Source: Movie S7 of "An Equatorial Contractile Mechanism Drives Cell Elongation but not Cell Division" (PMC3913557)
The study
The authors use live confocal imaging of embryos of the sea squirt Ciona intestinalis to test what actin, myosin and actin-binding proteins do in the notochord, a single-file row of 40 cells, during the stage when its cells change shape.

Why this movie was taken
It is part of the α-actinin test. Embryos were electroporated so that notochord cells, mosaically, express α-actininROD, a truncated α-actinin lacking the actin-binding region (mCherry fusion; red, the colour assignment inferred from the constructs), and lifeact-mEGFP, which labels actin filaments (green); overlap looks yellow. Unlabelled cells appear dark. Stage 15 h after fertilization. Single panel; each frame is a maximum projection of 16 confocal sections, 2 µm apart. The caption gives 17.8 s between stacks and 3 min in total, but the printed clock runs to about 5 min. Scale bar 25 µm. No wild-type control in this movie.

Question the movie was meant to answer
How do actin filaments and the cell surface behave over time in notochord cells expressing the truncated α-actinin?

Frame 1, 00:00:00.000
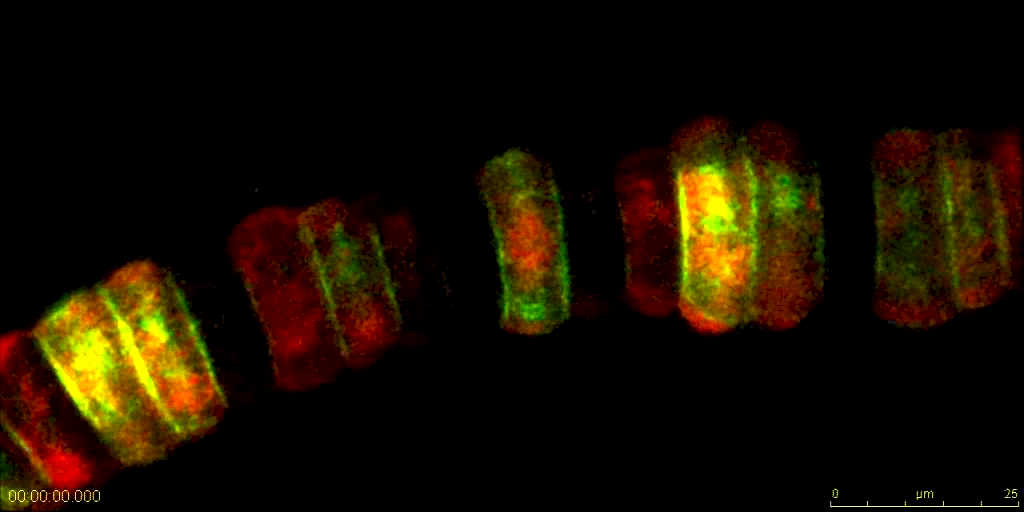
The Ciona notochord is a single file of 40 cells that stiffens and lengthens the tail. After intercalation, each coin-shaped cell lengthens along the body axis while its circumference shrinks. Work in this system points to an actomyosin ring around each cell's equator, on the circumferential surface midway between the two faces it shares with neighbours (called basal in Ciona papers, lateral cortex here). In normal embryos actin patches gather near each cell's anterior edge at about 16.5 h, join into a ring there by 17 h, and the ring then moves to the equator (PMC4612727). α-Actinin normally works as an antiparallel dimer that crosslinks actin filaments. The rod alone can still dimerise but cannot grip actin, so it probably pairs with the native protein and weakens crosslinking. The test is whether the cortex then stays organised and holds the surface steady.

These cells are still coin-shaped, about 9 µm long and 20 to 28 µm across, and stacked in file; the gaps are unexpressing cells. Lifeact marks actin most sharply along the transverse faces between neighbours, and elsewhere forms uneven patches. No complete equatorial band is evident, but at 15 h that may be normal and need not reflect the rod. The rod fills cell bodies diffusely, as expected without actin binding, and its level varies between cells. Several lateral ends bulge as rod-filled caps with little lifeact, perhaps cortex poor in filaments, though rounded edges may be normal at this stage. Projection mixes cortex with interior, so only time will show whether patches and caps are dynamic.

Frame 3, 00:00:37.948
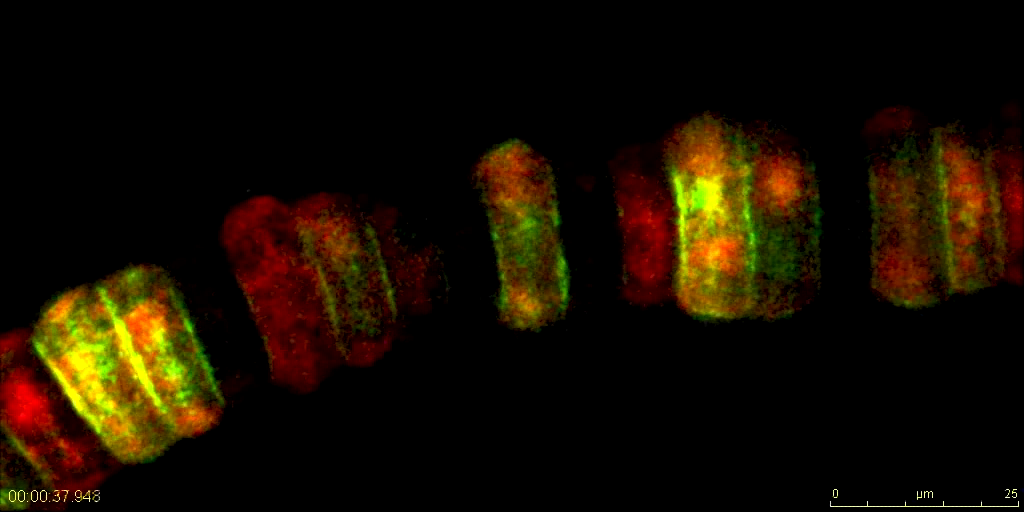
The lateral surface of these cells is blebbing. The rod-filled, lifeact-poor caps come and go within about 20 to 40 s, so they are probably not just resting rounded edges. In the pair farthest along the row, one cell's broad lower cap has drawn in and now carries a lifeact rim, while a new lifeact-poor bulge rises at its opposite end. In the brightest cell, rod-rich cytoplasm crowds the upper half by 19 s, with lifeact stronger relative to rod lower down, and by 38 s it is back in the lower half. In the isolated cell, the rod signal shifts from mid-body to the ends.

In other blebbing cells, pressure pushes out membrane where cortex is weak or detached, then actin reassembles beneath it and pulls it back; the lower cap fits that sequence. Round rod-rich spots replacing lifeact patches inside the outlines may be blebs seen face-on, though projection leaves this uncertain.

The whole tail drifts by about 1.6 µm in this interval, but neighbouring cells change differently while their transverse faces keep their actin and spacing, so the drift does not explain the pattern. Blebbing alone does not implicate the rod, because normal Ciona notochord cells also bleb at this surface as they elongate (PMC3913556). Weakened crosslinking might make it larger or more frequent, which needs a control.

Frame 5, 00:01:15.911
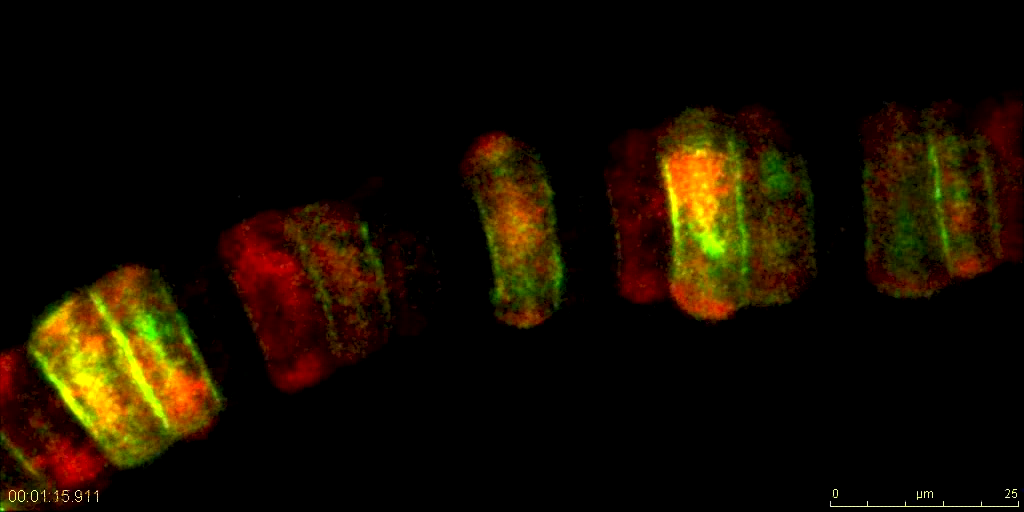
The cortex keeps blebbing, and actin appears to be rebuilt where cytoplasm had bulged. In the dimmer partner of the brightest cell, a round rod-rich spot gives way to a lifeact patch at the same place within about 20 s, and the patch is still there 19 s later. The far cell of the tail's other bright pair shows a similar replacement. This strengthens the idea that these spots are blebs seen face-on, with filaments then assembling beneath them.

The brightest cell nearly inverts its pattern. Its upper lifeact patch fades as rod-rich cytoplasm fills that region, lifeact concentrates lower down, and a lifeact-poor cap swells at the lower end while the upper cap loses rod. Cytoplasm is probably being squeezed from contracting regions toward weaker cortex. Sampling this coarse cannot separate patch flow from local disassembly and regrowth.

In the isolated cell, rod returns to mid-body. Transverse actin stays put, so the instability remains largely lateral, with no stable equatorial band.

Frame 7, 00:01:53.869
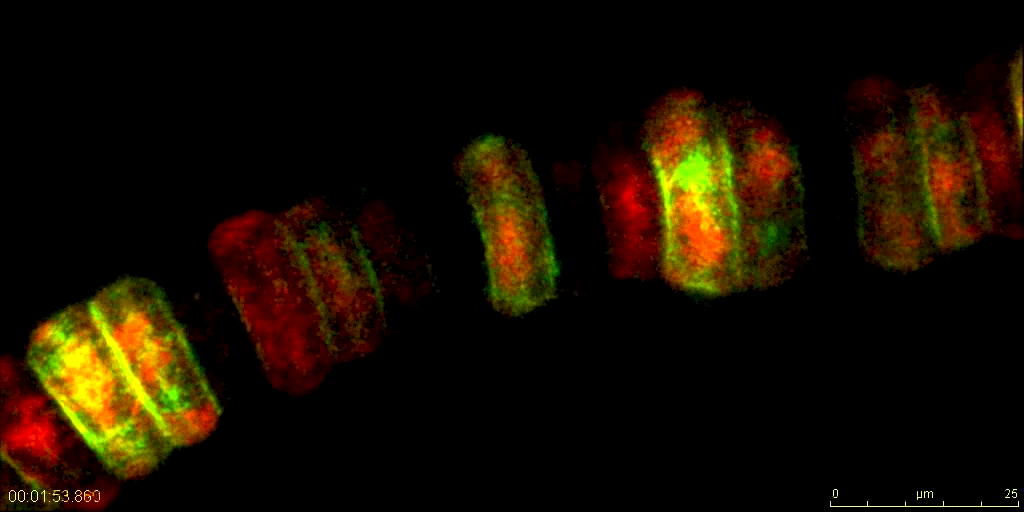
The actin cortex of these cells seems to seesaw rather than heal. In the brightest cell, lifeact moves back from the lower half to the upper within about 40 s, passing through mid-body. Its lower cap regains a lifeact rim as a lifeact-poor, rod-filled cap swells at the top, which roughly undoes the previous inversion. One round trip therefore takes roughly 65 to 75 s, though sampling is sparse.

Its partner makes the same swings, but about one stack later. At 1:16 it still carried upper lifeact after the brightest cell had switched to lower; by 1:35 rod-rich cytoplasm has replaced that patch, so both cells have lifeact lower down; at 1:54 the brightest cell has returned to upper and the partner has not. The far bright pair's cell nearer the isolated cell also changes, rod replacing its upper lifeact. In the isolated cell, rod fills both ends by 1:35, then returns to mid-body. Reassembled actin thus restores the surface only briefly.

Contraction in one region probably drives cytoplasm into weaker cortex, which then recruits actin in turn. Alternatively, contraction or blebs may travel around the circumference, like the periodic cortical waves that circle mouse blastomeres about every 80 s at the 8-cell stage (PMC8982894); projection cannot separate these. Transverse actin persists and no stable equatorial band forms.

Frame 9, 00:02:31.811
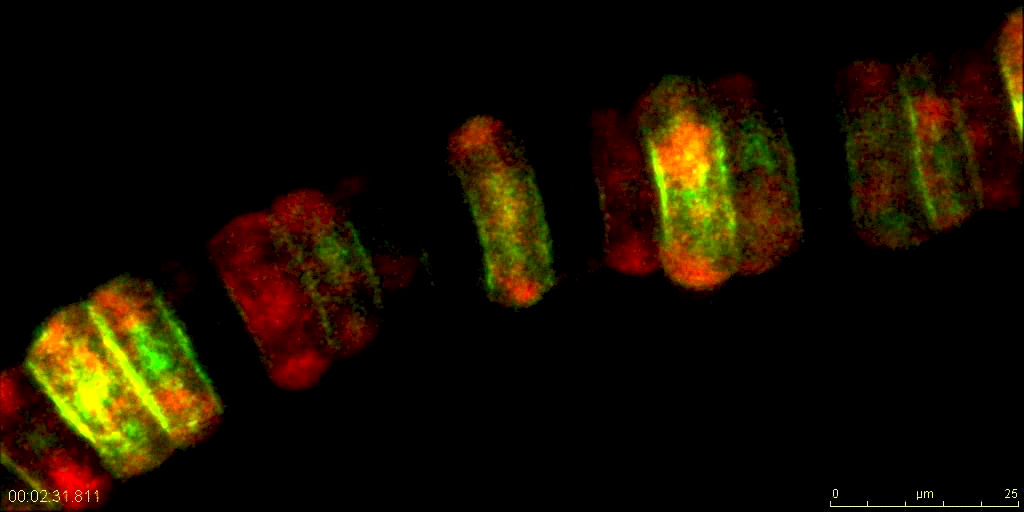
The lateral cortex keeps cycling. The brightest cell has returned almost to its arrangement of 76 s ago, consistent with a round trip of roughly 65 to 75 s. The order is informative: its lower cap loses its lifeact rim and fills with rod while the upper lifeact patch is still present. About 19 s later rod-rich cytoplasm occupies the patch site, and lifeact is spread through the lower half. Contracting cortex is probably forcing cytoplasm out at the weaker end, then relaxing or disassembling in turn.

Its partner follows rather than opposes it. The partner regains upper lifeact at 2:13, while the brightest cell still has its own upper patch, and keeps it at 2:32 after the brightest cell has switched to lower. In the isolated cell, rod moves from mid-body into both end caps as lifeact occupies the middle. This resembles a brief equatorial squeeze, and a single travelling bleb would not easily explain it.

Cells with strong rod but very little lifeact also swell at their ends, so a high lifeact level is an unlikely cause. Transverse actin persists.

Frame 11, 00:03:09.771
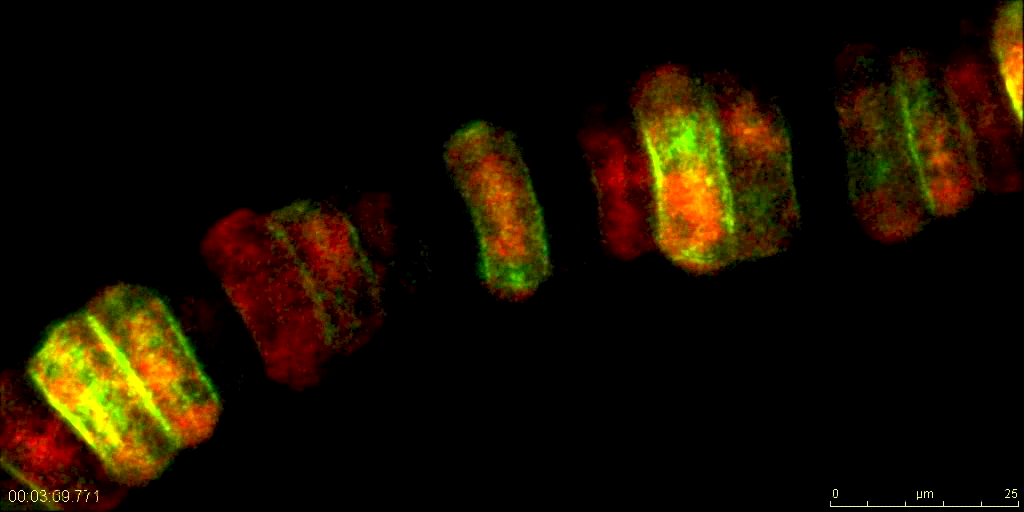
The cortex of the brightest cell completes another half-swing in about 38 s, again fitting a cycle of roughly 70 s. Midway its lifeact and rod are mixed along the body while lifeact returns to the lower cap. Lifeact then concentrates in the upper half, rod-rich cytoplasm fills the lower half, and a lifeact-poor cap bulges at the top. Filaments appear at the swollen lower end before the pattern has fully reversed, as expected if the bulge itself recruits new cortex.

The isolated cell reverses its earlier squeeze: its ends gain lifeact as rod returns to mid-body. Both ends respond together, which again fits a pulse of equatorial tension and release better than one travelling bleb.

The brightest cell's partner loses its upper lifeact patch to rod by 2:51, while the brightest cell is still in between, and keeps that arrangement at 3:10. Its delay behind the brightest cell, about a quarter cycle in the first two minutes, is lengthening toward half a cycle. The two cortices therefore seem to run at slightly different speeds, which favours independent oscillators over cells locked together by pressure across their shared face. Lifeact still outlines the transverse faces.

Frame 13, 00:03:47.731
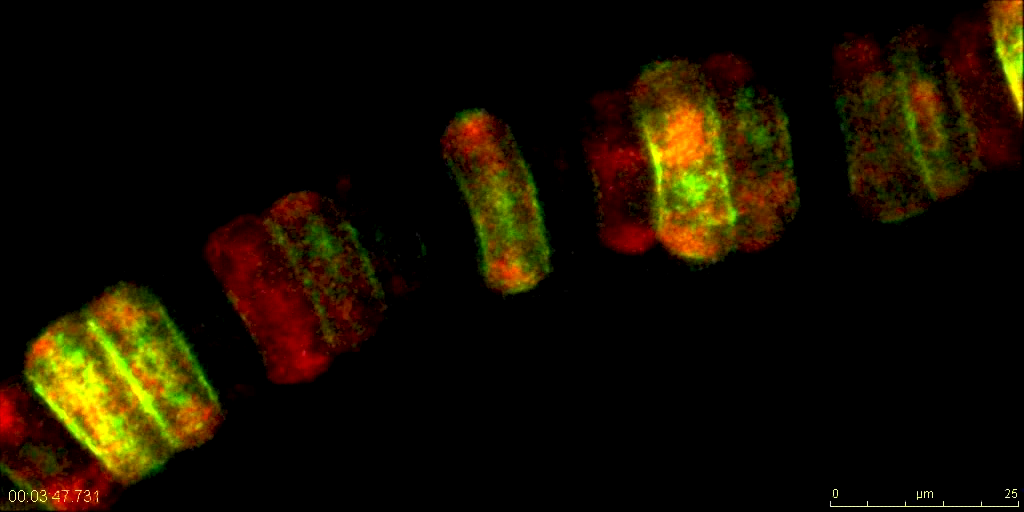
The cortex is oscillating, and two cells in different modes have similar but not identical periods. The brightest cell swings back within about 38 s, from upper to lower lifeact with rod-rich cytoplasm in its upper half, much as it was 76 s ago. The isolated cell repeats its squeeze a little sooner: rod already fills both end caps at 3:29, about 57 s after their last filling, then lifeact concentrates mid-body. Pulsed contraction, with filaments assembling and then releasing, probably drives both. In other animals actomyosin pulses recur every 60 to 200 s (PMC8982894), but myosin is not labelled here.

The brightest cell's partner now regains upper lifeact and fills its lower half with rod as the brightest cell does the reverse. The two cells are closer to true opposition than before, but they reached it by gradual slippage from a shorter delay, so this is weak evidence for pressure coupling.

In the dim pair at the end of the row, one cell's rod-filled lower cap shrinks steadily and gains a lifeact rim while a rod-filled cap rises at its other end, the clearest bleb retraction since the second note. Transverse actin again stays in place.

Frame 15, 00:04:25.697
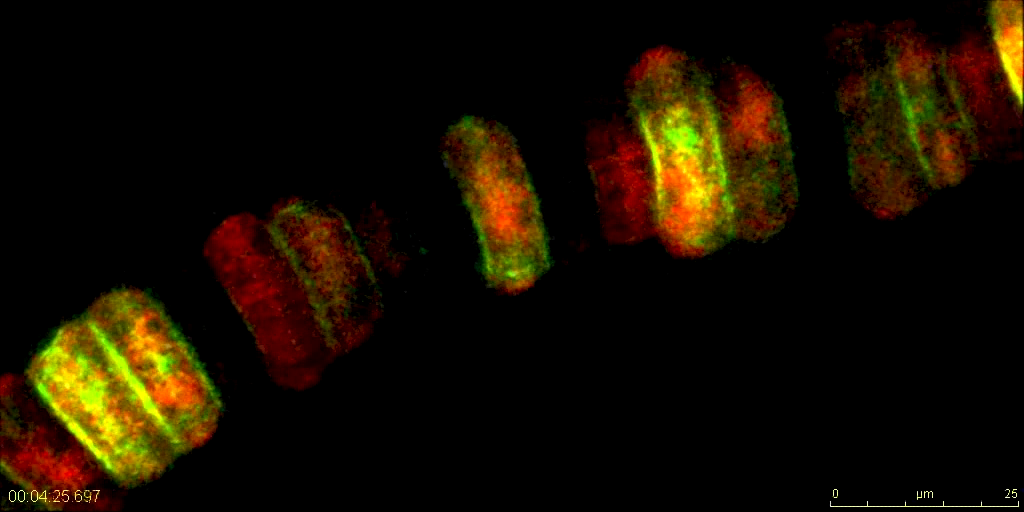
The lateral cortex completes another half-cycle without settling, so the brightest cell and the isolated cell both resemble their state 76 s earlier. In the brightest cell, the new upper lifeact patch is already forming within about 19 s, as rod-rich cytoplasm moves into the lower half. The lifeact-poor upper cap swells only afterwards, as expected if renewed actin contracts and pushes cytoplasm into weaker cortex. Its partner again swings the opposite way.

In the isolated cell, both ends gain lifeact as rod re-enters the body, first the upper half and then the middle, so the release is not perfectly symmetrical. A small rod-filled tip now lies beyond the lower lifeact arc, perhaps membrane starting to lift off that cortex.

The low-lifeact cell beside the brightest cell pulls in both ends, suggesting this symmetrical mode is not unique. In the dim end pair, the recent upper cap shrinks as the opposite end refills with rod. Transverse actin remains in place, leaving the lateral surface as the unstable domain.

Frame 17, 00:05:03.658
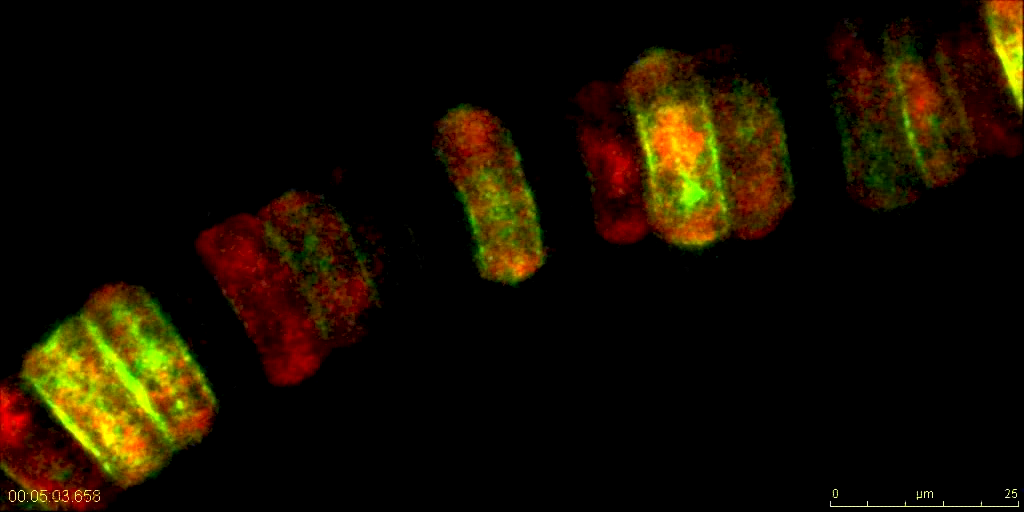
The lateral cortex of the brightest cell is still oscillating with no sign of damping. It again resembles its state 76 s earlier: by about 19 s, rod-rich cytoplasm has taken over the upper patch site, lifeact has gathered lower down, and the lower cap has swollen without a lifeact rim. By 38 s that cap has a rim again and the lower lifeact has tightened into a compact patch, probably contracting cortex. Its partner again swings the opposite way.

The isolated cell squeezes once more. Its small lower tip fills into a rod-rich cap while lifeact occupies mid-body, supporting the suspicion that it was a starting bleb; the caps then begin regaining lifeact. The low-lifeact cell beside the brightest one pushes both ends back out, strengthening the symmetrical mode.

Over five minutes, actin in these rod-expressing cells assembles repeatedly; in the brightest cell its patches lie mostly midway between the transverse faces but never join into a lasting ring, whereas transverse actin persists. Weakened crosslinking could explain this, and cells with mutant α-actinin are reported to lose their ring's equatorial position and elongate poorly (PMC4612727). But a complete equatorial ring is not expected this early, and normal cells also bleb (PMC3913556), so attributing the behaviour to the rod needs control cells of the same age.

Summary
The notochord stiffens and elongates the tail as each cell lengthens and narrows, which other work links to an equatorial actomyosin ring. Here, cells expressing α-actininROD kept lifeact along their transverse faces but rebuilt lateral actin repeatedly. By 0:38, rod-filled, lifeact-poor bulges were swelling and retracting, as in blebbing. Contracting cortex probably pushed cytoplasm toward weaker cortex, where actin then reassembled. The brightest cell cycled from the start: its lifeact patch and rod-rich cytoplasm exchanged halves with a period near 69 s, through more than four cycles without damping. The first 76 s fit this rhythm, with a reversal at 0:19 and another by 1:16. Its partner swung at about 77 s. The isolated cell instead moved rod between mid-body and both ends about every 65 s, and the low-lifeact cell beside the brightest one did likewise at about 70 s. Not every cell was so regular: one of the far bright pair showed no clear cycle. The brightest cell's patches lay mostly midway between its transverse faces but never formed a lasting ring, and it did not lengthen (about 9 µm throughout). The tail drifted by over 10 µm, but the patterns remain after following each cell.

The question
The movie answers the descriptive question clearly: lateral actin is unstable, assembling and dispersing over tens of seconds while the surface bulges and retracts. Transverse actin persists, though faintly in dim cells. In the brightest cell, 1:16, 2:32, 3:48 and 5:04 show lower lifeact, and 1:54, 3:10 and 4:26 show the opposite state. The 0:38 and 3:48 intervals show bulges gaining lifeact rims as they retract.

It answers the causal question only partly. Weakened crosslinking fits, and cells with mutant α-actinin are reported to lose their ring's equatorial position and fail to elongate (PMC4612727). But normal notochord cells also bleb during elongation (PMC3913556). In normal embryos the ring forms at the anterior edge around 17 h and moves to the equator later (PMC4612727), so its absence at 15 h may be normal. Rod-free cells at 17 h, in another movie of the study, show blebs that recruit actin and retract without a clear 70 s rhythm, but they are older and carry only the lifeact label. No control here matches the age, myosin and membrane are unlabelled, and projection mixes cortex with interior. Lifeact itself might also perturb actin.

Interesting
First, several cells cycle every 65 to 77 s, suggesting a cortical oscillator, perhaps pulsed Rho and myosin activity; mouse blastomeres show cortical waves of about 80 s (PMC8982894). I am confident of recurrence, less of the true period: stacks about 19 s apart could alias faster cycles. Faster single-plane imaging with myosin and Rho reporters, plus myosin inhibition, would test this, and same-age control cells would show whether it needs the rod.

Second, the brightest cell and its partner slipped in phase, the partner trailing by about a quarter cycle at first and by half a cycle at the end. Frames two apart make this look like constant opposition. Different periods favour independent oscillators over pressure locking, with moderate confidence from one pair. Longer recordings of many pairs, and laser ablation of one partner, could show any weak coupling.

Third, the isolated cell filled both ends together as lifeact occupied mid-body, perhaps a transient equatorial contraction. This could be ring machinery that assembles but is not stabilised, or pulses that normally precede the ring. Confidence is high for the pattern, low for the cause. Myosin imaging, same-age controls and rescue with full-length α-actinin would test it.

